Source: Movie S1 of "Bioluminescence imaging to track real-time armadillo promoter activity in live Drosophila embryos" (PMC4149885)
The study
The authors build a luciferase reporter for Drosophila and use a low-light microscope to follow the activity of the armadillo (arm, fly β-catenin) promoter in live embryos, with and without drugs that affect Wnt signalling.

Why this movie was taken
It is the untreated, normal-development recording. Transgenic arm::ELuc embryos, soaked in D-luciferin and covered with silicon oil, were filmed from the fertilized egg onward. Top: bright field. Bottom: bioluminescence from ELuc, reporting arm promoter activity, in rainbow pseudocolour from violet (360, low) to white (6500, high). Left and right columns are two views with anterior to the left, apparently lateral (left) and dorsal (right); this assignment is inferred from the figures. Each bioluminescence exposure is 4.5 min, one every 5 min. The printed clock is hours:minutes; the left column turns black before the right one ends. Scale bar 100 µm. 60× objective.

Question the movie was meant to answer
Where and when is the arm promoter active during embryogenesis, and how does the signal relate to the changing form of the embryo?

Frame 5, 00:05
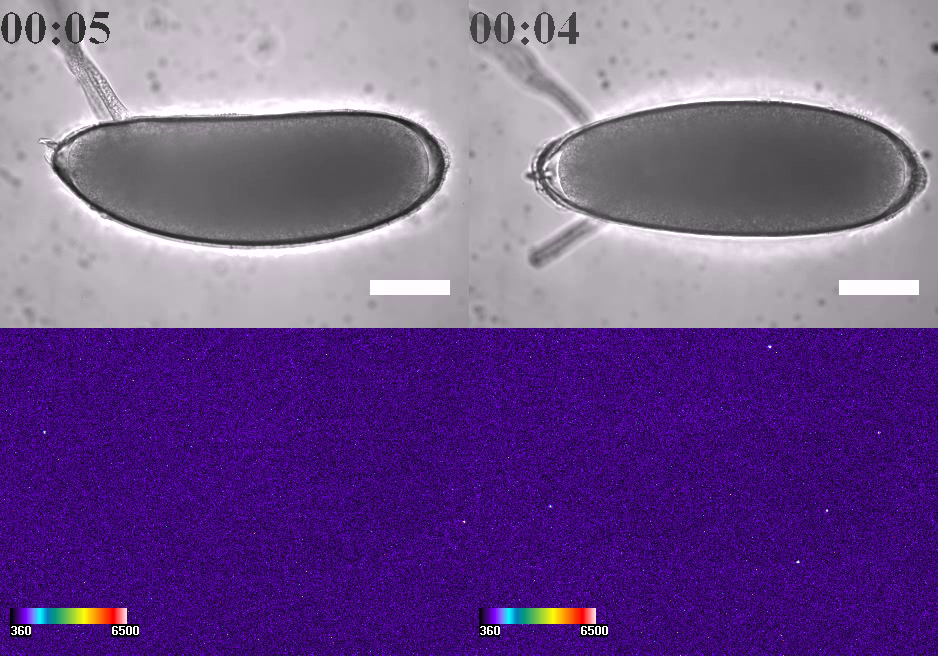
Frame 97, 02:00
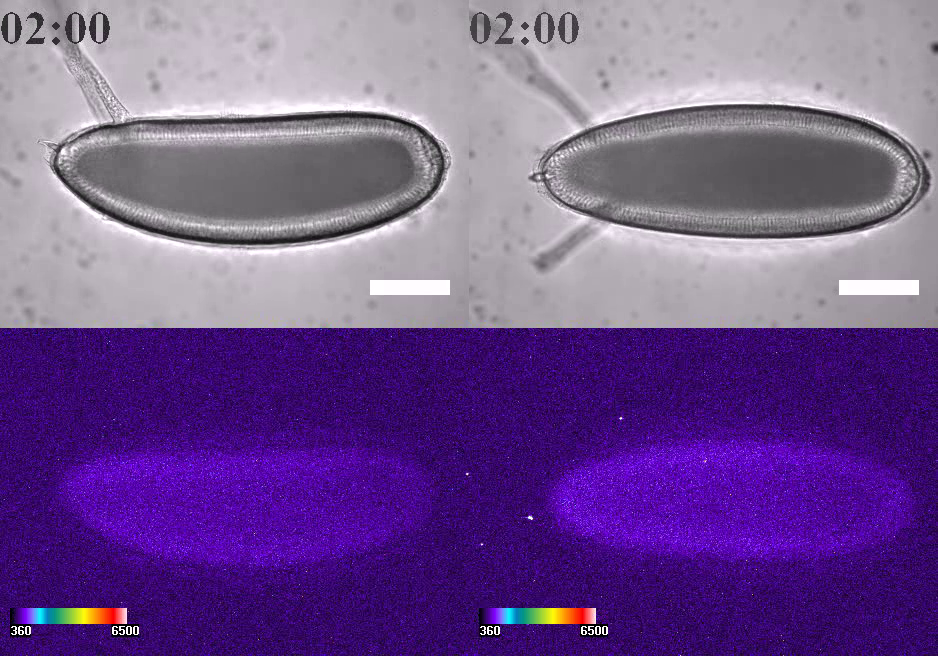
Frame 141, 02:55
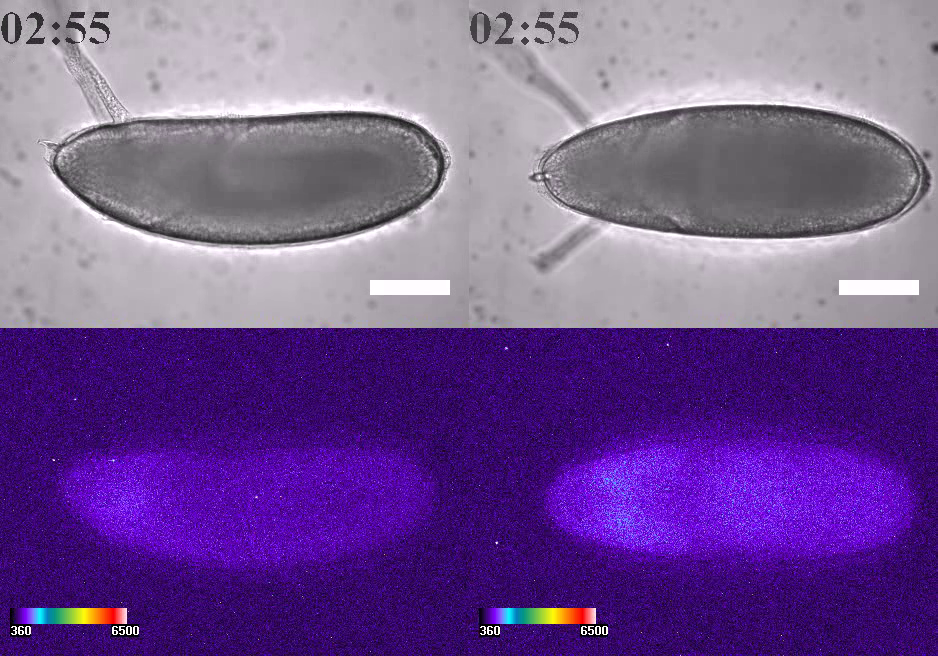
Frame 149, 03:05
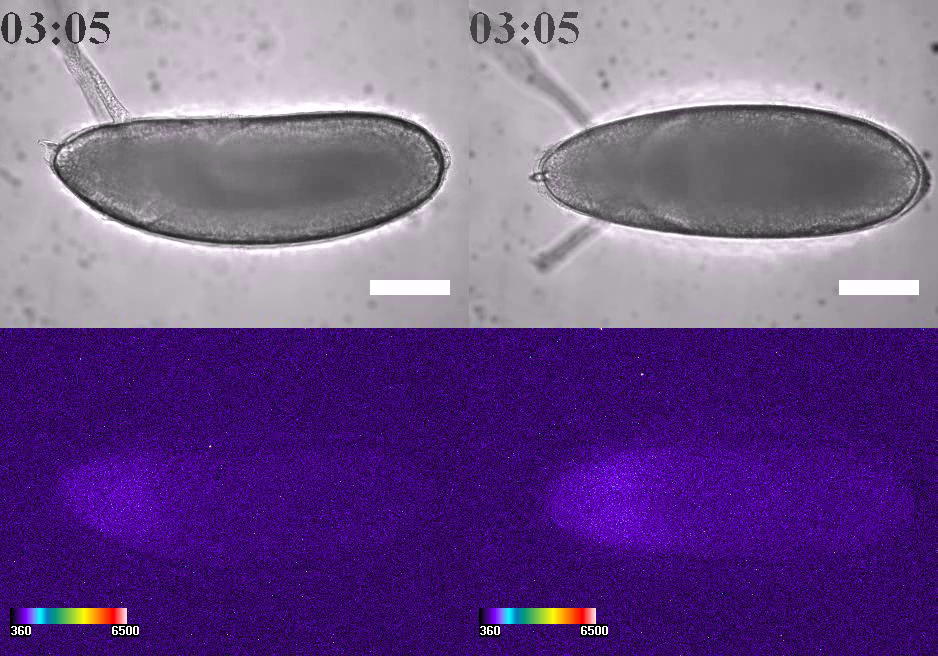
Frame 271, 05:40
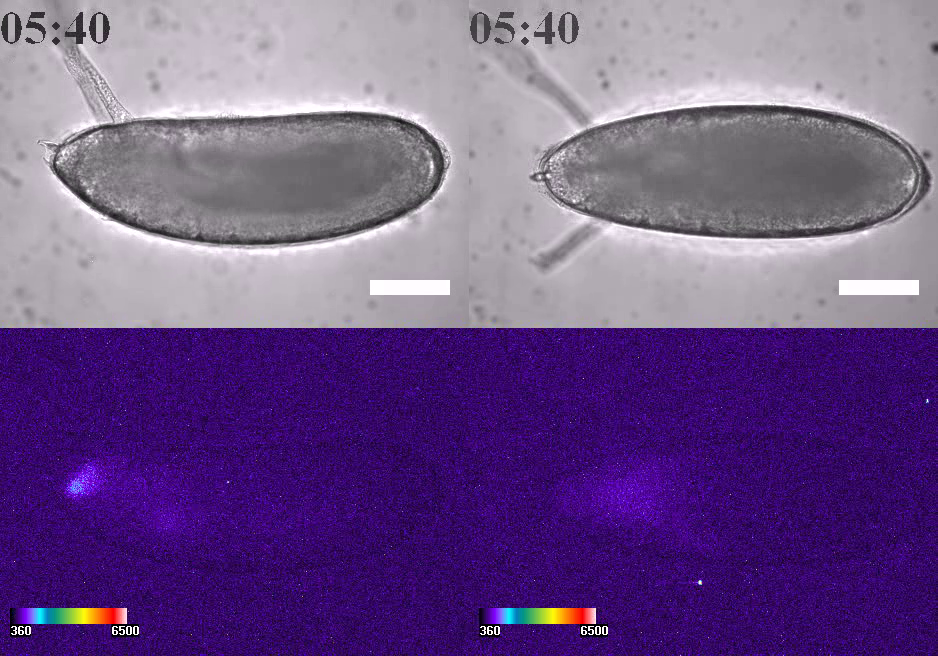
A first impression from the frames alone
ELuc light in the trunk collapses during germ-band extension, faster than a stable reporter enzyme should fade. Seen: trunk light peaks at about 02:45-02:50, falls three- to fourfold between 02:55 and 03:05 with the second five minutes losing the larger share, and is at background by about 03:25. The tissue looks intact and the medium does not change. It happens at the same time in two embryos that were almost certainly filmed separately. Known: stopping transcription leaves existing enzyme to decay by a constant fraction, so an accelerating loss needs another cause. Simple exhaustion of luciferin is also awkward, because far brighter light returns hours later. Inference: oxygen, ATP, pH or luciferin availability changes in a stage-linked way, or ELuc is actively destroyed as cells enter their post-blastoderm divisions. If so, this 'promoter' trace partly reports physiology at gastrulation.

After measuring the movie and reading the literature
Embryo's reporter glow collapses within minutes
In two of two untreated fly embryos the luciferase glow thought to show armadillo gene activity falls from its peak almost to nothing in the trunk within about 35 minutes, halving in under five minutes at its fastest; the cause was not tested, but the speed suggests that the light may not track gene activity alone.

No test of the cause was possible: ELuc protein, luciferin, ATP and oxygen were not measured, and no constitutive ELuc embryo was filmed. What follows separates the measured collapse from its explanation.

Seen: in 2 of 2 untreated embryos arm::ELuc light rises through cellularisation and early gastrulation, then vanishes. Trunk light peaks at 02:45-02:50 and falls 3.7-fold (left) and 3.5-fold (right) between 02:55 and 03:05; by 03:20 almost nothing remains. Fractional loss accelerates from 0.06 to 0.15 per minute in the left embryo and from 0.025 to 0.25 in the right, beyond within-embryo bootstrap error. Bright field, background and clock are steady. The head falls too, minutes later; in the left embryo it keeps a clear residue.

The reader takes acceleration as proof against promoter shut-off. It is not, because a gradual end to synthesis also accelerates loss. What matters is the final speed: light cannot fade faster than enzyme is lost or disabled. That needs a half-life of about 3-5 minutes, against hours for ordinary beetle luciferases (general knowledge, not measured here). Simple shut-off is therefore less likely, though fast turnover or active destruction remains open.

The drug movies, one embryo each, are mixed. In BIO the egg glows from the first exposure and light spreads slowly from the anterior in an embryo that never develops. I read this as luciferin reaching maternal enzyme; the authors read it as promoter activation. In ionomycin weak light also rises and falls, but more slowly and before the cephalic furrow, whereas untreated embryos begin to fall about 35-45 minutes after it. This counts against a fixed link to germ-band extension, unless the drug shifts the timing.

Whole-embryo luciferin exhaustion is unlikely, since about 29- and 40-fold more light follows without new substrate. A small accessible pool could still run out or be cut off; a depletion curve fits well.

The paper says expression 'disappeared between stages 8 and 10', but its figures skip the collapse and its speed is not considered. Luciferase light is known to depend on substrate supply in cells (PMC5117186, abstract only) and on ABCG2 efflux in mice (PMC4745077, passages opened). What is left as new is a measured minutes-scale collapse in 2 embryos: a new case of a known reporter caveat. Deciding experiments: constitutive ELuc through the same window, luciferin injection at 03:05, and ELuc protein at 02:45 and 03:10.

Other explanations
1. Real arm shut-off with unusually fast ELuc turnover (about 27%). For: it is the paper's reading, and head and trunk differ. Against: needs a half-life of 3-5 min. Not excluded, because ELuc turnover was not measured.

2. Active stage-linked destruction of ELuc, e.g. clearance of peroxisome-bound enzyme (about 15%). For: fits a sigmoid fall. Against: no independent evidence. Post-blastoderm mitoses are a poor trigger: head domains are known to divide early, yet the head loses light last in 2 of 2.

3. Whole-embryo luciferin exhaustion (under 5%). For: a Michaelis-Menten depletion curve fits almost as well as the logistic (rmse 3.8 and 4.5), so shape alone does not reject it. Against: with no luciferin added, light integrated over frames 391-820 is about 40-fold (left) and 29-fold (right) the early light, lower bounds because of saturation. Running out of a small accessible pool belongs under the best explanation.

4. Focus, opacity, splice or display artefact (under 3%): bright field, background and clocks are steady.

A fixed trigger by germ-band extension came out against: untreated embryos (2 of 2) begin to collapse about 35-45 min after the cephalic furrow (02:10-02:15); the ionomycin embryo begins about 01:05-01:10, before its furrow at about 01:25. The drug may cause that shift.

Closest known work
Opened:
- PMC4149885 (source): reports the disappearance; not its speed, trunk-then-head order or any substrate cause.
- PMC4745077 (passages only), nearest opened paper on mechanism: D-luciferin is an ABCG2 substrate, and blocking ABCG2 raises luciferase light in mouse brain. Same: light depends on luciferin access. Differs: mouse barrier, no development, no fly.
Not opened, abstract only:
- PMC5117186: tests whether substrate saturates firefly luciferase in cells; luciferin concentration changes apparent circadian amplitude. Closest in principle.
- PMC12235419: constitutive luciferase still shows a rhythm in duckweed.
- PMC2848861: introduces ELuc.
Left as new: only the measured minutes-scale, trunk-before-head collapse in 2 fly embryos and the half-life bound it sets. Ten searches found no report of it, which is weak evidence of absence.

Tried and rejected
Splices, focus or opacity change, saturation and background drift: checked and rejected. Single exponential: rejected by fit. Michaelis-Menten depletion: not rejected by shape, only as a whole-embryo pool by later light. Acceleration alone as proof against promoter shut-off: rejected, since gradual loss of synthesis also gives it. Mitotic domains: disfavoured by trunk-first order. Fixed link to germ-band extension: not supported by ionomycin. Acceleration in ionomycin: depends on the floor chosen. Searches on ELuc half-life, fly embryo ATP, eggshell permeability and fly efflux pumps gave nothing decisive. A check opened an unrelated paper.

